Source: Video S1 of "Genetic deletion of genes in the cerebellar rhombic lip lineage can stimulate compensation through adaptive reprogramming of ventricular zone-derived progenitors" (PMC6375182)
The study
The authors delete Gli2, which encodes the main activator of Sonic Hedgehog signalling, in granule cell precursors of the mouse cerebellum. They then examine cerebellar growth and the behaviour of Nestin-expressing progenitors (NEPs), using fate mapping and live imaging.

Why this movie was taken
It is the control for live imaging of NEPs, to be compared with slices from Gli2 conditional mutants. It shows an ex vivo sagittal slice (cut at 250 µm) of the cerebellar vermis, lobule 2/3, from a postnatal day 8 Nes-CFP/+ mouse without the Gli2 deletion. Native CFP from the Nestin reporter marks NEPs and is shown in grey; there is no second marker. Single panel, confocal. Image stacks were taken every 5 min for 4 h according to the caption (the main text says about 6 h of imaging for this experiment). No clock, scale bar or structure labels are visible in the first and last frames.

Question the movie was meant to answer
Do CFP-positive cells in a control slice change position over a few hours, and if so, which cells and in what direction?

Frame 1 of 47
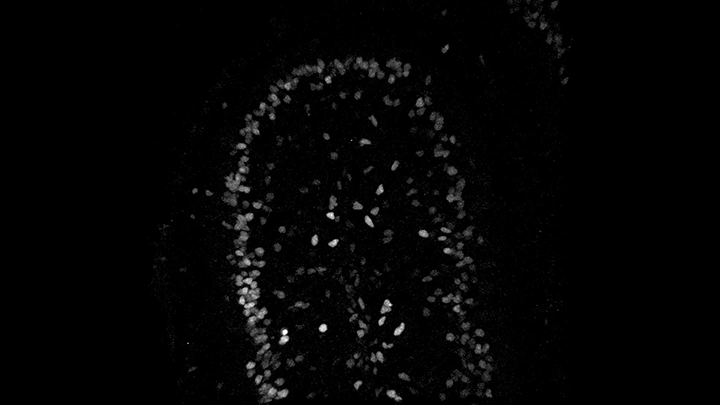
This slice holds a folium of postnatal day 8 cerebellum in which CFP marks Nestin-expressing progenitors (NEPs). Other work places these cells in two main niches: NEPs in the Purkinje cell layer, which give rise to astrocytes and Bergmann glia, and NEPs in the white matter, which give rise to interneurons and astrocytes. Granule cell precursors proliferate outside them, in the external granule layer, driven by Sonic Hedgehog from Purkinje cells. When that layer is depleted, Purkinje-layer NEPs can move outward and replenish it. Here Gli2 is intact, so the slice gives the baseline for that response.

At the start, NEPs and probably Bergmann glia that keep the reporter form a crowded arc that outlines the lobule at the Purkinje cell layer. The compact signals look like nuclei or cell bodies, so processes cannot be followed. Within the arc, sparser cells occupy the presumptive internal granule layer and white matter; several are bright and elongated, a shape that fits migration but does not prove it. Very few CFP-positive cells lie outside the arc, where the molecular and external granule layers should be, so there is no sign yet of large-scale outward recruitment. One still frame cannot show movement; later frames must reveal who moves, and where.

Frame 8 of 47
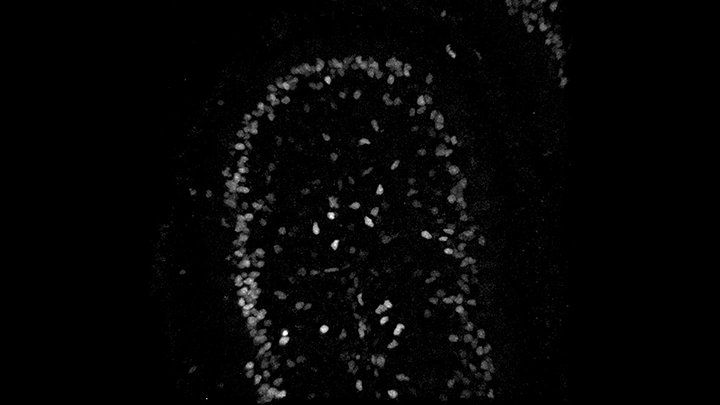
Over these roughly 35 minutes, a minority of NEPs in the lobule core move individually while the Purkinje-layer population holds its place. One bright, elongated core cell advances about one cell length toward the lobule tip while its bright neighbour mainly reorients. A dimmer cell below them draws out into a thin rod and slides toward the lobule axis, as expected if its nucleus is squeezing through packed tissue. Neighbours differ in path and the lobule as a whole hardly shifts, so slice drift cannot explain this.

These are probably white-matter-derived interneuron or astrocyte precursors, but CFP alone cannot tell which. A touching pair deeper in the core becomes more clearly resolved but stays in contact; it was two bodies from the start, so no division need be invoked. Outside the arc, one cell changes from a single body to a two-lobed one, by division or nuclear deformation. The arc sends no visible stream outward, fitting an intact granule cell precursor layer.

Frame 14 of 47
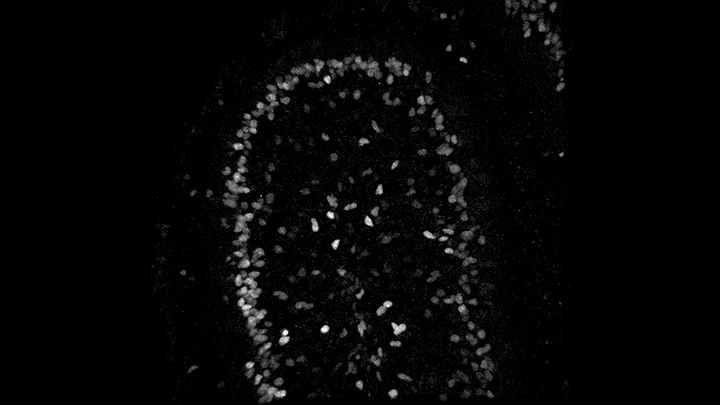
Scattered NEPs or their progeny keep moving in short bursts, while the Purkinje-layer arc holds position over this half hour. The thin, rod-shaped core cell slides about one cell length further toward the lobule axis within roughly 10 minutes, becomes compact, then stays put. That move-and-pause pattern resembles the saltatory migration of immature interneurons elsewhere, with the nucleus probably deforming to pass between neighbours. Deeper in the core, a bright cell slides against an elongated neighbour within about 20 minutes and remains in contact. Their meeting is convergence, not division, so touching pairs cannot be assumed to be sisters.

Outside the arc, the two-lobed body resolves into two separate cells. This makes simple nuclear deformation unlikely and fits division, although two overlapping cells parting remains possible. One stays near the original site while the other moves away alongside the lobule, not out of the arc. The intact lobule still shows no coordinated outward recruitment from its Purkinje-layer NEPs.

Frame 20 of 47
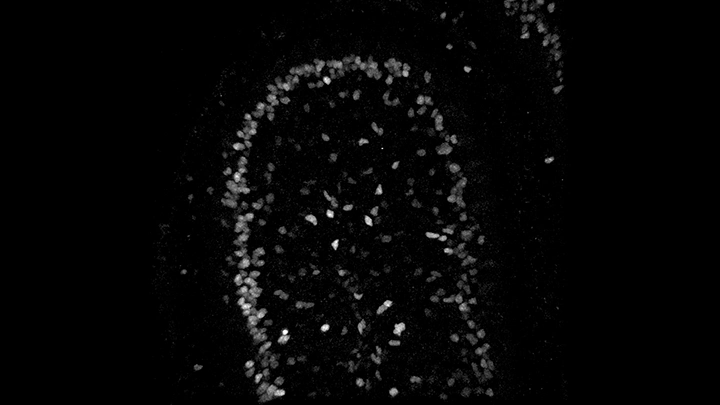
Individual CFP-positive cells keep moving, while most NEPs in the Purkinje layer stay within about a cell width of where they were. The clearest travellers are outside the arc. One enters the imaged field as a small spot between this lobule and its neighbour, then moves about a cell length toward this lobule, so it is travelling inward rather than leaving this arc. Another moves about a cell length along the flank. These may be immature interneurons, which in other slices climb the molecular layer and then travel along its outer edge (PMC5483635), but the layers are unlabelled here.

In the core, one cell near the base slides about a cell length sideways. A large irregular body draws out toward the lobule tip and resolves into a bright, narrow rod and a dimmer body behind it. Their unequal brightness and the lack of any rounding favour two overlapping cells parting over a division. The bright cell that advanced earlier curves and gains about half a cell length. With no shared direction, this looks like ordinary dispersal, not a repair response.

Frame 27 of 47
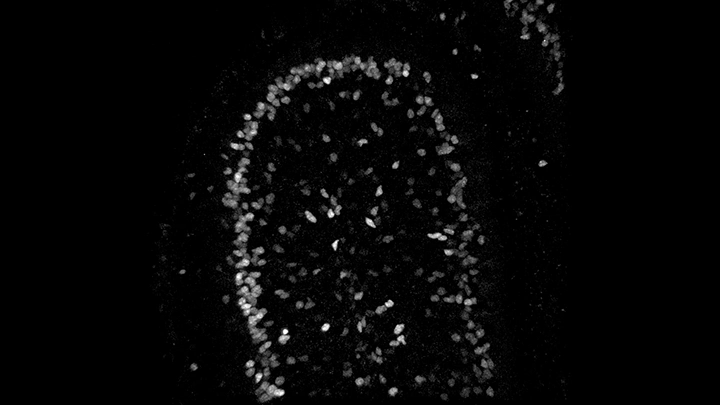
Core cells continue to rearrange locally by short moves, while the Purkinje-layer arc keeps its place. Near the lobule's centre, a cell pinches and stretches about 10 minutes in and by the end lies against a bright neighbour, roughly a cell length away. This is another convergence rather than a division, and the stretching fits a nucleus being drawn through a tight gap.

Toward the base, a large lobed CFP-positive body separates into two, one ending beside a third cell. This body is the pair of cells that met earlier and stayed in contact, so they are parting after a temporary contact and no division is needed. On one flank of the arc, a single elongated body now reads as two, lined up across the layer, with the outer one only a fraction of a cell length further out. That could be a small outward shift or a neighbour becoming visible.

Outside the arc, one cell continues slowly toward this lobule. Others near the tip move along the flank, the brightest mainly in the first 15 minutes, and it gets no closer to the neighbouring lobule. This suggests individual dispersal, not recruitment from the arc.

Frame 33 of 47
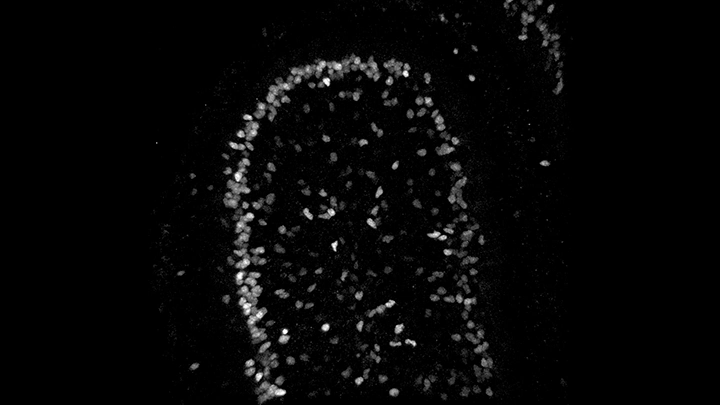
Cells in the lobule core keep dispersing singly while the Purkinje-layer NEPs hold the arc. Near the centre, the cell that had just reached a bright neighbour slips past it and reappears on the other side within about 20 minutes, so contact between these cells does not stop migration. Toward the base, two touching CFP-positive cells pull apart by about a cell length. The one heading away from its partner is compact until the end, then becomes a narrow, pinched body. A nucleus squeezing through a tight gap would look like this, though early division cannot yet be excluded.

Nearby, the dimmer member of a narrow pair probably leaves its partner and within about 20 minutes lines up behind two other cells, so this short row can form by arrival rather than division. Closer to the arc, a dim cell emerges beside a neighbouring pair, stretches into a rod and moves about a cell length toward the lobule tip, then shortens, which supports the earlier saltatory reading.

Outside the arc, the bright cells barely move, suggesting a pause. NEPs still send no outward stream from the Purkinje layer.

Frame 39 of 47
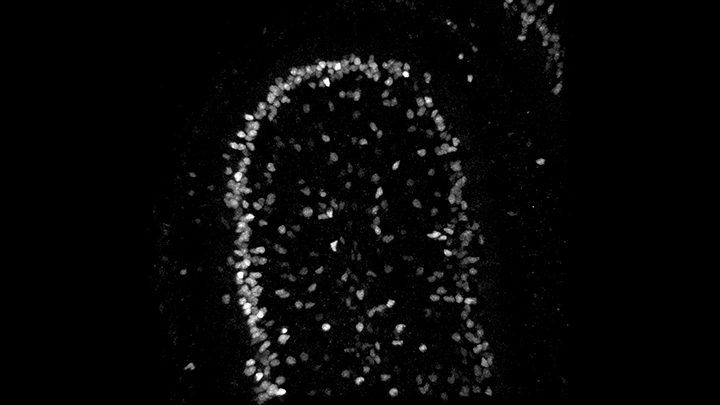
Core cells keep moving singly, but one now seems to be entering mitosis. It is the bright, elongated NEP or progeny cell that earlier travelled about two cell lengths toward the lobule tip. It folds into two lobes within 10 minutes, then by 20 minutes becomes an evenly filled sphere, about as wide as it was formerly long and thick on average, and stays so. Its signal is about a fifth dimmer per area, while its total signal falls only about a tenth. Mitotic rounding with nuclear envelope breakdown, spreading a nuclear-enriched CFP through a larger volume, would explain this. No daughters are visible yet, so swelling or damage remains possible.

Toward the base, the pinched cell moves about another cell length away from its partner and within 20 minutes is compact and still single. That favours a nucleus squeezing forward over early division. Near the lobule axis, another bright cell draws out and slides about a cell length toward the base.

Outside the arc, a small cell between the lobules advances mainly in the first 10 minutes. The Purkinje-layer NEPs stay in place, still without outward recruitment.

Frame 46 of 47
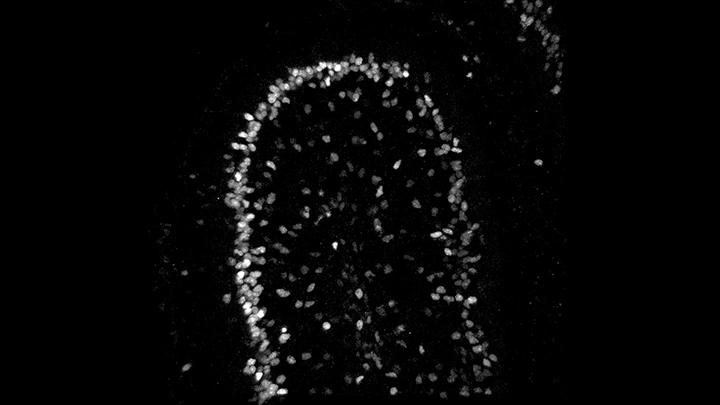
One progenitor in the lobule core completes division, the clearest proliferation event in this control. The sphere splits into two lobes within 10 minutes, aligned roughly along the lobule's long axis, and these soon read as two smaller bodies that stay close together. Rounding followed by a split into similar bodies makes swelling or damage unlikely. Because this cell had migrated before it rounded, at least one of the moving core cells is a cycling progenitor rather than a postmitotic interneuron.

Toward the end, about a quarter of the core cells lose much of their CFP signal together within about 10 minutes, while the arc at the tip and on one flank does not. That is too fast for Nestin switching off and probably means part of the core left the focal range. It also weakens the reading of one nearby cell, seen only as a thin, bent strand at the end, as a squeezing nucleus. Toward the base, the short row breaks up: one member leaves, turning into a rod pointed along the lobule axis, so the row was a transient alignment.

Outside the arc, small cells between the two lobules shift by up to a cell length. Purkinje-layer NEPs hold position, so this intact lobule shows local core dispersal and division without mass outward recruitment.

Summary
In the normal postnatal cerebellum, Nestin-expressing progenitors (NEPs) in the Purkinje cell layer give rise to astrocytes and Bergmann glia. White-matter NEPs give rise to interneurons and astrocytes (PMC12342822). With Gli2 intact, granule cell precursors supply their own layer, so NEPs should have little cause to replace them.

Over the 47 frames, about 225 minutes at 5 minutes per frame, the CFP-positive arc at the presumed Purkinje cell layer kept its shape and position. Only 29 frames are new images and the rest repeat the one before, so most events are timed to no better than 10 minutes; if each new image is one 5-minute stack, the movie spans only about 140 minutes. Inside the arc, a minority of cells moved singly. One bright core cell advanced roughly two cell lengths toward the lobule tip by frame 27, slowed, rounded by frame 37 and split in two by frame 42. Others stretched, slid and became compact again, as expected of nuclei squeezing through packed tissue. Cells met, stayed in contact for a while and parted, or slipped past each other. Between the lobules, sparse cells moved toward this lobule or along its flank.

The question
Yes, some CFP-positive cells change position, and the movie answers this partly. Frames 1, 14 and 27 show single core cells moving by one to a few cell lengths with no common direction: toward the tip, sideways or toward the base. Of 39 core bodies that could be followed throughout, 5 ended more than about a cell width from where they began; of 28 on one flank of the arc, none did. Fast movers are easily lost, so the core figure is a minimum. Between the lobules, one cell moves about two cell lengths toward this lobule, mostly between frames 14 and 27, while another travels along the flank until frame 31 and then drifts back slightly. One arc body shifts outward by just under a cell length by frame 31, with a second body behind it, then goes no further. There is no visible outward stream. Single outward moves could be missed in the crowded arc. CFP alone identifies neither layer nor cell type, and one control slice cannot establish what Gli2 loss changes.

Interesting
1. About a quarter of the core cells dim sharply between frames 42 and 44, some partly recovering by frame 46, while the arc brightens gradually and unevenly over the whole movie. The dimming is clear, but its speed points to part of the core leaving the focal range rather than Nestin switching off. Re-examining the full z-stacks, with a constant nuclear label beside CFP, would test it.

2. The core cell that divides (frames 37 to 42) is the same one that had migrated toward the tip, so moving core cells include cycling progenitors. Its two daughters stay close until the end, which may mean a pause before migrating. The migration and division are fairly certain; a general pause is a guess from one case. Longer imaging with a chromatin label and sparse clonal tracing would test it.

3. Some bright core cells hardly move for the whole movie, including a touching pair and a single cell toward the base, while nearby cells travel. They could be settled progenitors, glia or unhealthy cells. The immobility is clear, the cause is not. Tracking with a death dye, then staining the same cells for SOX2, S100β and PAX2, could separate these.

